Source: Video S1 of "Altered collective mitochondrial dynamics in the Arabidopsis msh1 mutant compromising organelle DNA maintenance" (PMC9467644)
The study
The authors crossed an Arabidopsis thaliana msh1 mutant, which lacks normal function of MSH1 (a nuclear-encoded factor that maintains mitochondrial and chloroplast DNA), with a line whose mitochondria carry a matrix-targeted GFP. They film single hypocotyl cells, track the mitochondria by computer, and compare how they move and meet one another with wild-type (mtGFP) cells and another mutant, friendly.

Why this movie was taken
It is the example recording of the mutant line. It shows one hypocotyl cell of a 4-5 day old mtGFP-msh1 seedling by laser scanning confocal microscopy. Green: GFP in mitochondria. Red: propidium iodide stain around the cell, and also chloroplast autofluorescence, collected in the same channel. For analysis, single cells were cropped along the cell wall outline and, where needed, corrected for drift. One panel, 120 frames, about 1.9 s apart; the printed clock runs from 0 to about 231 s. Scale bar 10 µm.

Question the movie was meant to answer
How do the mitochondria in an msh1 mutant cell move, and how are they placed relative to one another and to chloroplasts over time?

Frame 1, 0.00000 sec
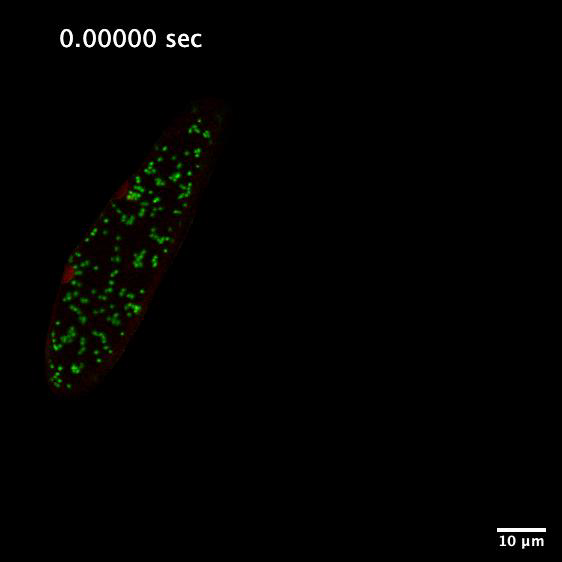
This hypocotyl epidermal-type cell, about 70 µm long, keeps its mitochondria as a population of separate bodies, which matrix-targeted GFP shows as well over a hundred dots and short chains, each dot roughly a micrometre across. In plant cells generally, a large vacuole presses the cytoplasm into a thin layer under the wall, where myosin motors carry mitochondria along actin, mixed with pauses and passive jostling. Individual plant mitochondria often hold less than a full mitochondrial genome, so meetings, and sometimes fusion, are thought to let them share DNA and proteins. Without MSH1, organelle DNA is less well maintained; the experiment asks whether the cell changes mitochondrial movement and encounters in response.

At the start, the mitochondria occupy nearly the whole imaged cortical layer, but unevenly: singles lie among pairs, chains and tight groups of several, with organelle-poor gaps that probably mark where the vacuole presses close to the membrane. Two chloroplasts, seen by autofluorescence, sit against one side wall, and several mitochondria lie beside each, one group appearing to touch or overlap the upper chloroplast. Such contact could favour metabolite exchange, or simply reflect crowding in thin cytoplasm. A single frame cannot separate lasting association from chance meeting, nor fused mitochondria from neighbours closer than the optical resolution.

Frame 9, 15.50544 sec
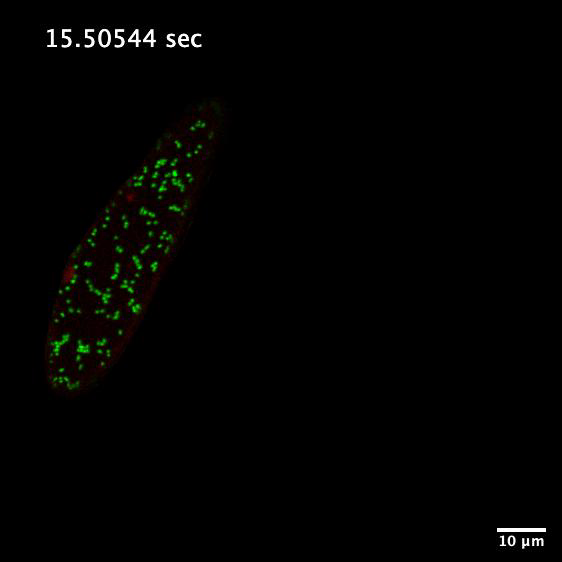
The cell is remixing its mitochondria within seconds, while part of the population stays parked. Most chains and groups have been rebuilt with a new arrangement. Yet a tight group against the wall opposite the lower chloroplast, and a pair further up that side, hold their places throughout. This mix fits some mitochondria being carried by myosin on actin while others are tethered or lie off active tracks, though the filaments are not labelled.

The mitochondria beside the upper chloroplast leave its flank by about 8 s, as its wall-side profile fades. A smaller autofluorescent body, a little over 1 µm wide, appears about 2 µm further inward. For a few seconds both are visible side by side, so it is a separate body, probably a small plastid. Mid-cell mitochondria sharpen over the same seconds, so the imaged depth probably shifted off the chloroplast, and how long its contacts lasted is uncertain. The lower chloroplast stays put while its neighbours change; a hooked chain beside it at about 6 s soon disperses. Near the lower cell end, mitochondria regroup into two compact clusters, so encounters continue, but proximity alone does not show fusion.

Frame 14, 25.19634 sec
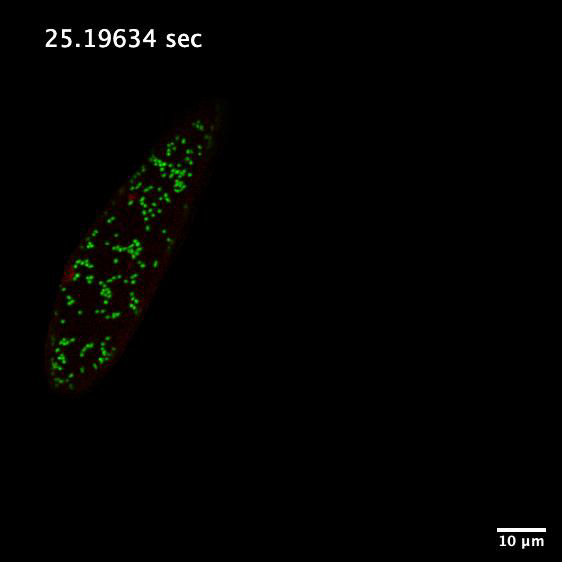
The cell keeps trading one mitochondrial grouping for another, and several now form at once. The two compact clusters near the lower end loosen within about 2 s and end as open arcs. Meanwhile, mitochondria gather beside the lower chloroplast from about 19 s, packing tightly by 21 s and then stretching into a bent chain. Because its partners rearrange while it stays put, this chloroplast may sit in a cytoplasmic pocket that slows passing mitochondria, though active docking is also possible.

Another group packs inward of the upper chloroplast by 21 s and has spread into separate dots by 25 s, so packing here does not mean lasting union. A branched mid-cell cluster, assembled by 23 s, still persists in altered form. The parked wall group thins into a chain, while a short row just inward of it barely moves, suggesting retention acts on individual mitochondria. A nearly empty band still crosses the lower cell, probably where cytoplasm is thin or out of focus.

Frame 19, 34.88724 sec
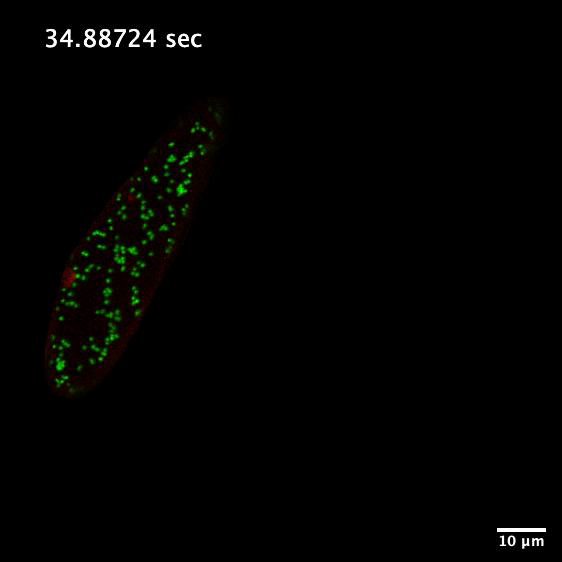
The cell now sends mitochondria into the nearly empty band across its lower part. Up to about 29 s the band separates two populations, but by 31 s mitochondria occupy its side opposite the lower chloroplast, and by 33 to 35 s a beaded chain links the two there. This weakens my earlier reading of the band as simply thin or out-of-focus cytoplasm: at least that side is passable, perhaps along a cytoplasmic strand or actin track, while the middle stays sparse, probably because of the vacuole.

Retention continues beside this traffic. The parked wall chain and the short row inward of it remain, as does a tight group across from the upper chloroplast, although its members shift. The mid-cell cluster opens by 27 s, yet mitochondria pack there again by 35 s, so the site may collect changing members. The lower chloroplast's chain breaks up, leaving a few scattered neighbours, which favours passing contact over stable docking.

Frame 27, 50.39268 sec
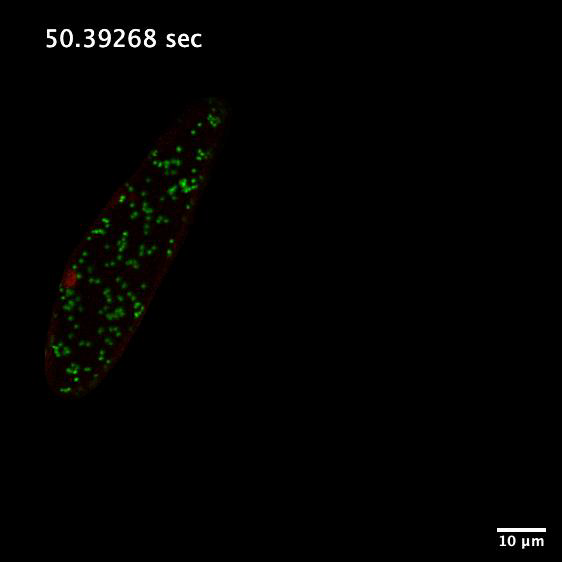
The cell shows more mitochondria across its lower cortex while retaining others at fixed sites. The beaded chain across the lower band breaks up from about 37 s, and by 43 to 50 s scattered mitochondria occupy much of the formerly sparse middle. I had attributed that gap to the vacuole; a temporary lack of organelles now looks possible too. But mid-cell mitochondria dim and blur over these seconds while those along the walls do not, so the section is probably slipping deeper and some newcomers may belong to another layer. The upper chloroplast's wall-side profile faintly returns from about 43 s beside the small plastid, which fits that shift.

Retention is clear in a short row along the wall between the two chloroplasts and a pair on the opposite wall, both in place throughout, probably tethered or off active tracks. The mid-cell cluster meanwhile loosens into smaller groups. A mitochondrion stays at the lower chloroplast's inward edge, and others collect below it from about 41 s, changing places but remaining nearby. This tempers my passing-contact reading: some association may last, although one position could hold successive occupants. By 50 s mitochondria also group at the upper tip.

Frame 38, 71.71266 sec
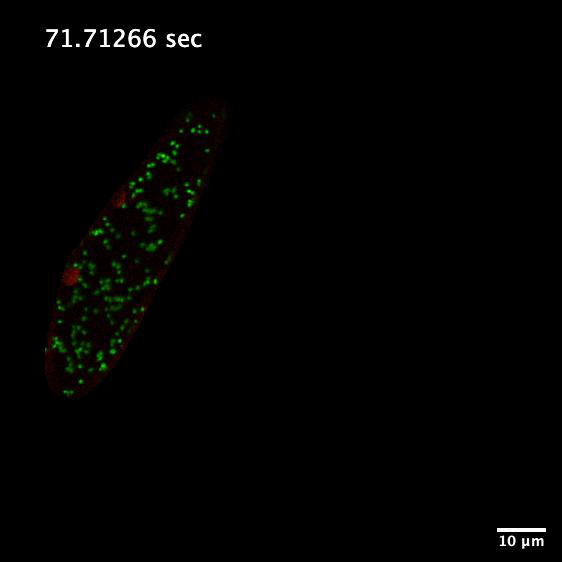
The cell keeps its mitochondria exchanging neighbours, while its upper chloroplast is again in the imaged layer. Its autofluorescence sharpens close to its old wall position by about 58 to 62 s. Mid-cell mitochondria are now at their dimmest and most blurred, while those along the walls keep their brightness. The section has therefore probably moved deeper into the cell, and the chloroplast need not have moved. Mitochondria sit close to its inward side from about 62 s, and by 72 s a beaded row runs from beside it up along the wall. Such alignment suggests a shared actin track or cytoplasmic strand, though both are unlabelled.

Across from it, the mitochondria pack into a branched cluster at 54 s, then thin into a loose line along the wall, while the group at the upper tip disperses. The short row between the chloroplasts stays, but the pair on the opposite wall is gone by the end, so the retention I inferred there was only temporary. At the lower chloroplast, mitochondria remain at the upper and inward edges in changing arrangements, which fits successive occupants, although individuals cannot be followed securely.

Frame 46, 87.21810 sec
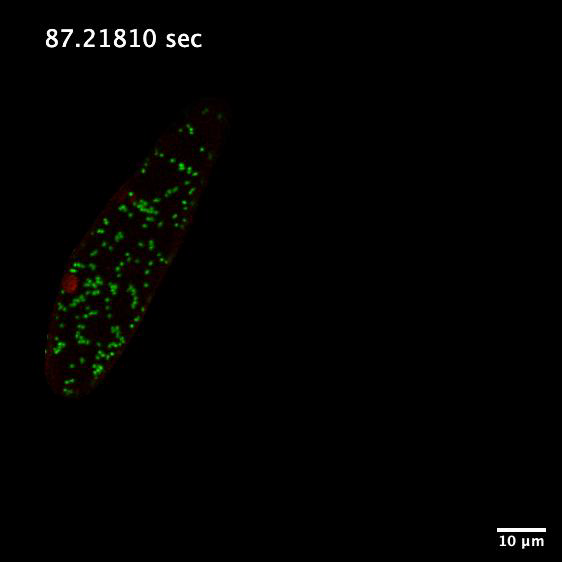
The cell dissolves the wall-side row in its upper part while holding some groups nearly in place. The beaded row above the upper chloroplast breaks up by about 77 to 81 s, and by 85 to 87 s mitochondria form a loose line across the cell instead, so any shared track was used only briefly or has been remodelled. That chloroplast fades again from about 81 s as mid-cell mitochondria regain sharpness, the reverse of its earlier return. The small plastid beside it stays in place, so a change in imaged depth explains this better than the chloroplast tilting or shifting.

Just inward of it, a mitochondrial group stays throughout, stretching into a row and packing again; a wall group below the lower chloroplast also persists, but the short row between the chloroplasts thins.

The lower chloroplast is not strictly fixed, as I implied: it creeps about 1.5 µm along the wall toward the lower end while the nearby wall group holds position. Mitochondria pack against its upper edge at 79 to 81 s, then spread by 85 s, again favouring transient encounters over firm docking.

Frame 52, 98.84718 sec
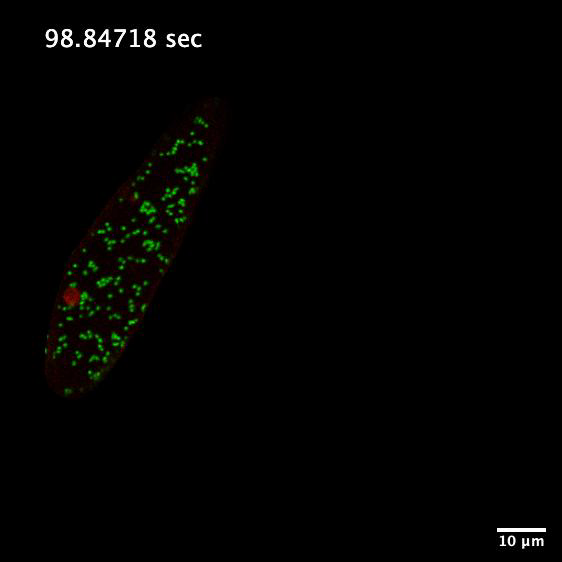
The cell is now moving its lower chloroplast as well as its mitochondria, so contacts between them can change from either side. The chloroplast slides almost 3 µm along the wall toward the lower cell end, slowly at first and with its largest step in the last 2 s, while the cell outline stays put. Plant chloroplasts can move on actin, but local cytoplasmic flow could also carry this one. Mitochondria pack just below its inward edge at 93 s and then loosen, and the advancing chloroplast meets a few there by 99 s. This neighbour change therefore need not reflect mitochondrial docking.

Along the opposite wall, mitochondria line up in a long beaded row at about 91 to 95 s, then break into pairs and clumps, again suggesting a briefly used track. The loose line across the upper cell gives way to a wall-side cluster, tightest at 97 s. The group inward of the upper chloroplast persists but opens into a ring-like arrangement, consistent with local retention without lasting union.

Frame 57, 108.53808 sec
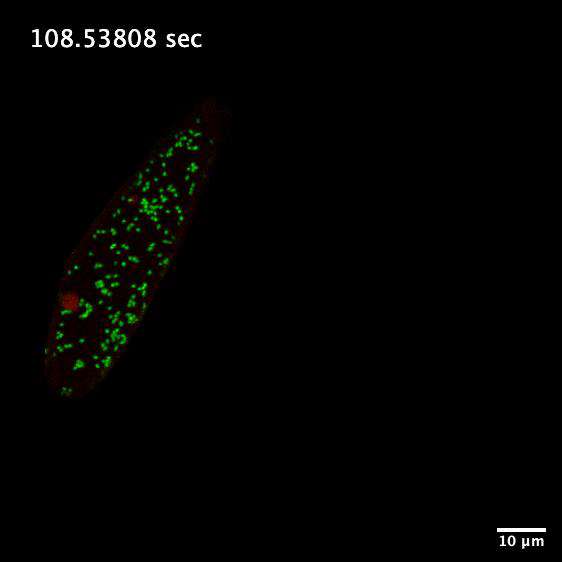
The cell slows its lower chloroplast almost to a stop, yet mitochondria keep regrouping around it, so their exchange does not depend on the chloroplast moving. The chloroplast advances only about 1 µm more, mostly between 101 and 105 s. Mitochondria pack against its inward edge at 101 s, form a curved chain by 103 s, loosen, then gather into a hook by 109 s. Repeated grouping here suggests a favoured collecting site, while the changing shapes argue against rigid docking. Two mitochondria on the wall above it hold their places as the chloroplast moves away, so their retention probably does not depend on it.

The ring-like group inward of the upper chloroplast opens into rows, then becomes a larger, denser cluster by 107 to 109 s, probably by recruiting neighbours. In the lower cell, mitochondria concentrate toward the wall opposite the lower chloroplast, leaving a sparse area below that chloroplast. This renewed gap strengthens the view that such spaces come and go with organelle redistribution, although the vacuole may contribute.

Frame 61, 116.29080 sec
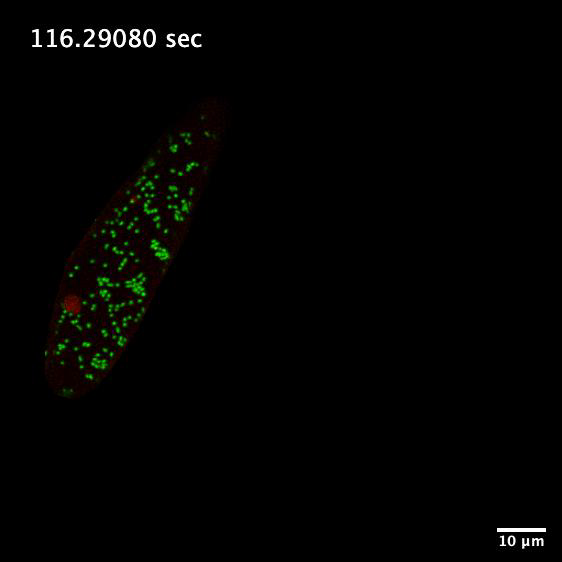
The cell is moving its densest mitochondrial gatherings from one cortical site to another. The cluster inward of the upper chloroplast opens by 112 s and becomes a bent chain by 114 s, so the recruitment I inferred there was short-lived. Meanwhile, along the wall opposite the lower chloroplast, mitochondria form a branched group with a beaded line running up the wall at 112 s. The line is gone by 114 s, leaving two groups, and the upper one packs tightly by 116 s. Mitochondria probably travelled along a shared track into one or both groups, though individuals cannot be followed across 2 s gaps. Another compact cluster forms near the lower end by 116 s.

The lower chloroplast creeps less than 1 µm, while its neighbouring hook breaks into a row beneath it by 112 s and then scatters. Mitochondria also spread into the sparse area below, confirming that this gap was temporary. The two on the wall above still hold, so long retention and rapid exchange coexist within a few micrometres.

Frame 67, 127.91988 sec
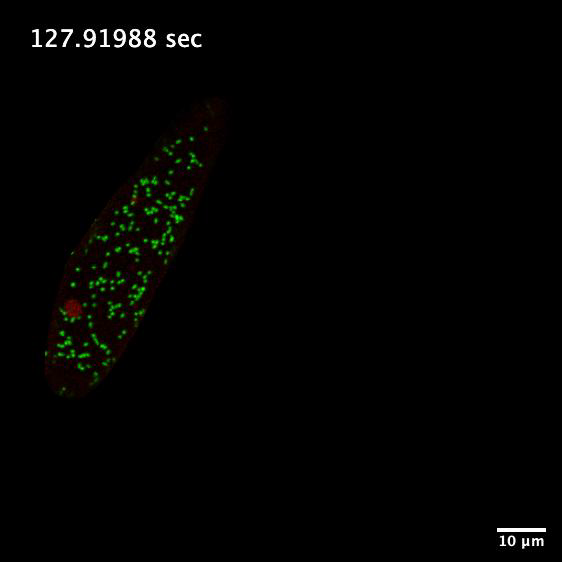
The cell is breaking up its densest mitochondrial gatherings rather than merging them into larger bodies. Along the wall opposite the lower chloroplast, the branched group separates into pairs and short rows by about 122 s. The packed group above it lasts until 120 s, then loosens into a line along the wall. The compact cluster near the lower end opens by 120 s. Separate dots re-emerge at these sites, which argues against wholesale fusion, though brief exchange between individual mitochondria would not show.

Mitochondria vacate the area below the lower chloroplast again from about 120 s, and by 128 s a curved beaded chain spans its inner part, probably along a track. Several stay against that chloroplast's lower edge from 118 s as it creeps under 1 µm, perhaps loosely tethered or simply collected there. Of the two held on the wall above, one shifts about 1.5 µm toward the chloroplast between 118 and 120 s, then stops, so its retention is releasable. In the upper half, the small plastid keeps a mitochondrion against it in every frame, as it has since about 109 s. Different individuals may be taking turns.

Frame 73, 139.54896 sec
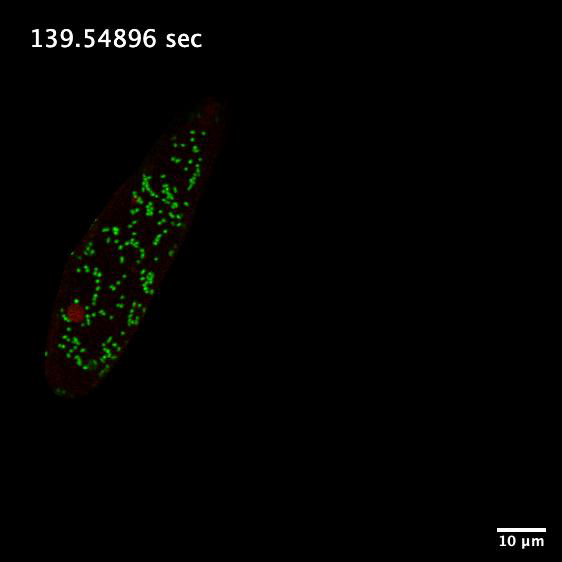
The cell gathers mitochondria across its upper half, then spreads them along the wall. Opposite the upper chloroplast, they draw into a dense cluster by about 130 s, which is tightest at 134 to 136 s and opens into separate rows by 138 to 140 s. As it loosens, a beaded line extends up the adjacent wall, then becomes a denser row nearer the tip by 140 s. This fits export along a shared actin track, though the filament is unlabelled and individuals are not resolved. Beside this traffic, the small plastid still has at least one mitochondrion within about 1 µm in every frame.

At the lower chloroplast, a chain forms from its inward side at about 134 s and lasts in changing form to 140 s, longer than many earlier chains. The mitochondrion released earlier has probably moved again, to this chloroplast's upper edge by 136 s, where it stays as the chloroplast shifts about 1 µm; its former companion remains parked. Wall-side neighbours also persist while lower-edge ones leave, so contact duration varies around one chloroplast. Near the lower end, a clump tight at 132 s opens into an arc around a sparse centre.

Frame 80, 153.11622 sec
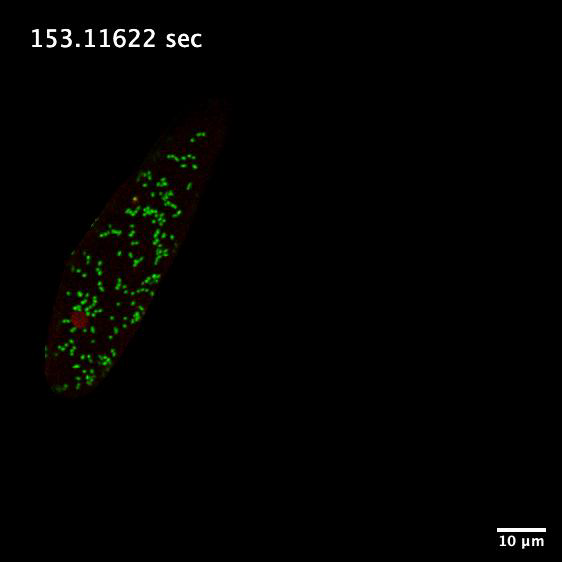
The cell now collects mitochondria beside its lower chloroplast while the chloroplast itself resumes moving. The long-lived chain on its inward side shortens by 143 s and is lost by 147 s. Neighbours then form an arc over the chloroplast's upper inward edge at 149 s and pack there by 151 s, remaining grouped at 153 s. Over the same seconds the chloroplast creeps about 1.5 µm toward the lower end and slightly inward, with the cluster on its trailing side. Local flow or shared actin could carry both, but loose tethering is possible.

The arc near the lower end breaks into groups by 147 s, and mitochondria spread into the formerly empty space closer to the tip. In the upper half, the row along the wall gives way to a line across the cell from 147 s. A mitochondrion overlaps the small plastid from 147 to 153 s, the closest phase of an association in which at least one has stayed within about 1 µm since 109 s. Successive partners could maintain it, and stacking in depth could mimic contact.

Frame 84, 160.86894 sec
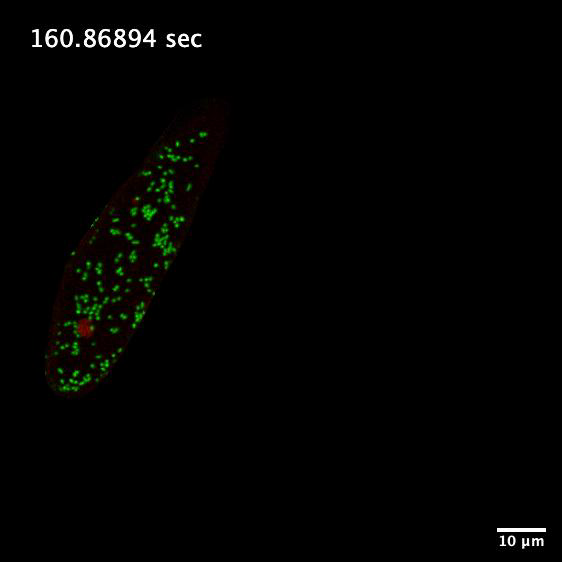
The cell carries its lower chloroplast away from the mitochondria gathered behind it, so the grouping there belongs more to the site than to the chloroplast. The chloroplast moves about 2 µm toward the lower end and inward, while the cluster on its trailing side stays nearly where it was, changes from a pack to short rows and is left slightly behind by 161 s. This weakens the loose tethering I suggested. A few wall-side neighbours remain close, and one mitochondrion overlaps the inward edge at 161 s.

The association at the small plastid outlasts these contacts: a mitochondrion overlaps it until 157 s, then lies at its side. Some mitochondrion has now been within about 1 µm in every frame for over 50 s, longer than chance passage readily explains amid so much exchange. This could reflect a real tether or a resting place used by successive mitochondria.

Just inward of it, a row condenses into a compact rosette by 159 s, and a branched cluster builds along the opposite wall. Mitochondria also leave the area below the lower chloroplast and line the lower tip, probably redistributed along cortical actin.

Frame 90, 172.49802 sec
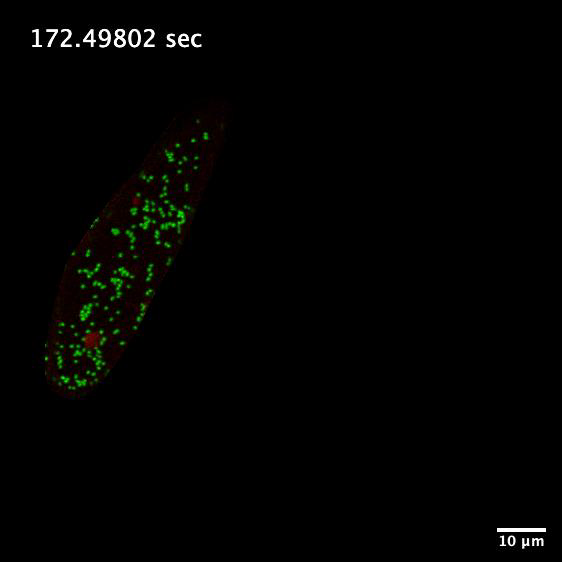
The cell returns mitochondria to the site its lower chloroplast has left, strengthening the view that gathering there depends on the place. The trailing short rows scatter by 163 to 165 s, then neighbours regroup from 167 s and form a tight cluster by 172 s, while the chloroplast creeps nearly 3 µm further toward the lower end and inward. A cytoplasmic pocket or actin junction could collect passing mitochondria, but neither is labelled. Ahead of the chloroplast, mitochondria refill the sparse area, and others line its inward edge, so it gains new neighbours as it travels.

In the upper half, the long association at the small plastid ends: the adjacent mitochondrion is gone by about 169 s, after nearly 60 s with at least one alongside. The rosette opens by 165 s into loose rows. The branched cluster opposite briefly trails a line down the wall at 165 s, then breaks up, and a hooked chain stands slightly nearer the upper tip by 172 s. Beside this exchange, a pair just below the small plastid and a compact clump farther down stay put throughout, showing local retention.

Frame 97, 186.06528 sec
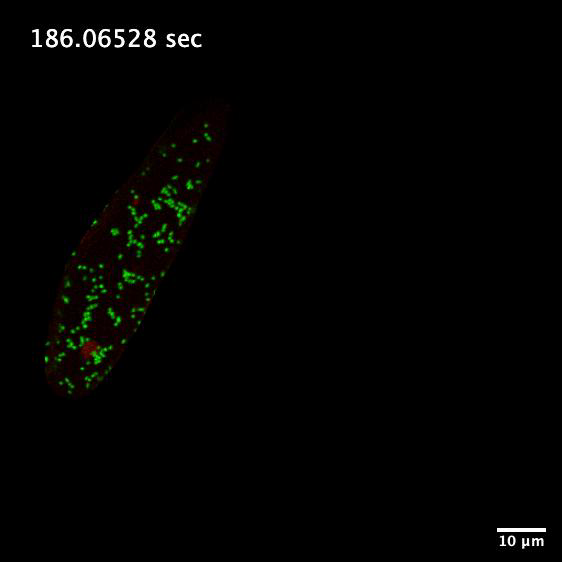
The cell brings its lower chloroplast nearly to rest and packs mitochondria against it, while the gathering site it left behind holds on. The chloroplast moves about 2 µm toward the lower end, mostly between 174 and 182 s, then stalls. Mitochondria border or overlap its inward edge from about 178 s and form a dense cluster there at 186 s, as the area ahead of it thins again. Behind it, the tight cluster loosens from 176 s into a column that persists to 186 s, further evidence that this place retains mitochondria without the chloroplast.

In the upper half, a branched chain forms below the small plastid by 182 s and takes over the position of the parked pair, so that pair was not firmly held. The compact clump farther down does stay throughout, now for over 20 s. By 184 to 186 s, rows converge on the cluster at the opposite wall while mitochondria thin toward the upper tip, probably reflecting transport along unlabelled actin.

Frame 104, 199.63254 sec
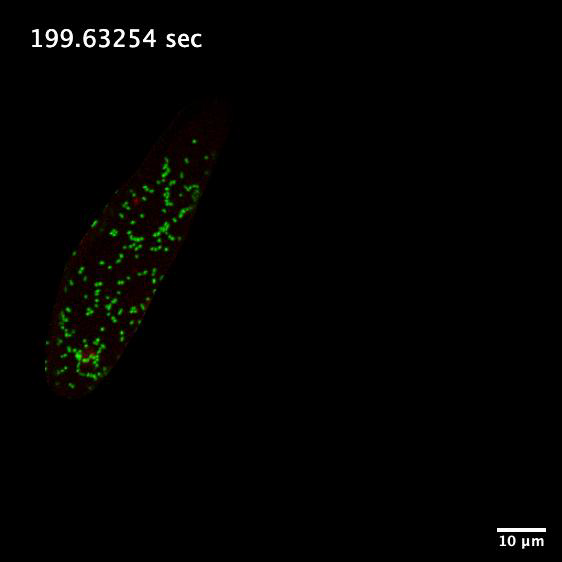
The cell gathers mitochondria around its lower chloroplast and then reshapes that crowd into a chain, while the site behind it empties. The column there breaks up from about 190 s, so the gathering site I described as holding on is temporary too. By 194 s mitochondria crowd the chloroplast's upper and inward edges, perhaps including some from the column, though individuals cannot be traced. The crowd then loosens, and by 200 s a beaded loop extends from the chloroplast's edges around the space below it. The chloroplast shifts only about 1.5 µm, so its neighbours mainly rearrange themselves, possibly along curved actin.

In the upper half, the dense cluster at the opposite wall opens into arcs by 194 s, then a line along the wall at 196 s and separate rows by 200 s, while the upper tip is left nearly empty. The branched chain below the small plastid also disperses. The compact clump farther down stays put, now for almost 40 s, which makes tethering or exclusion from active tracks more likely there.

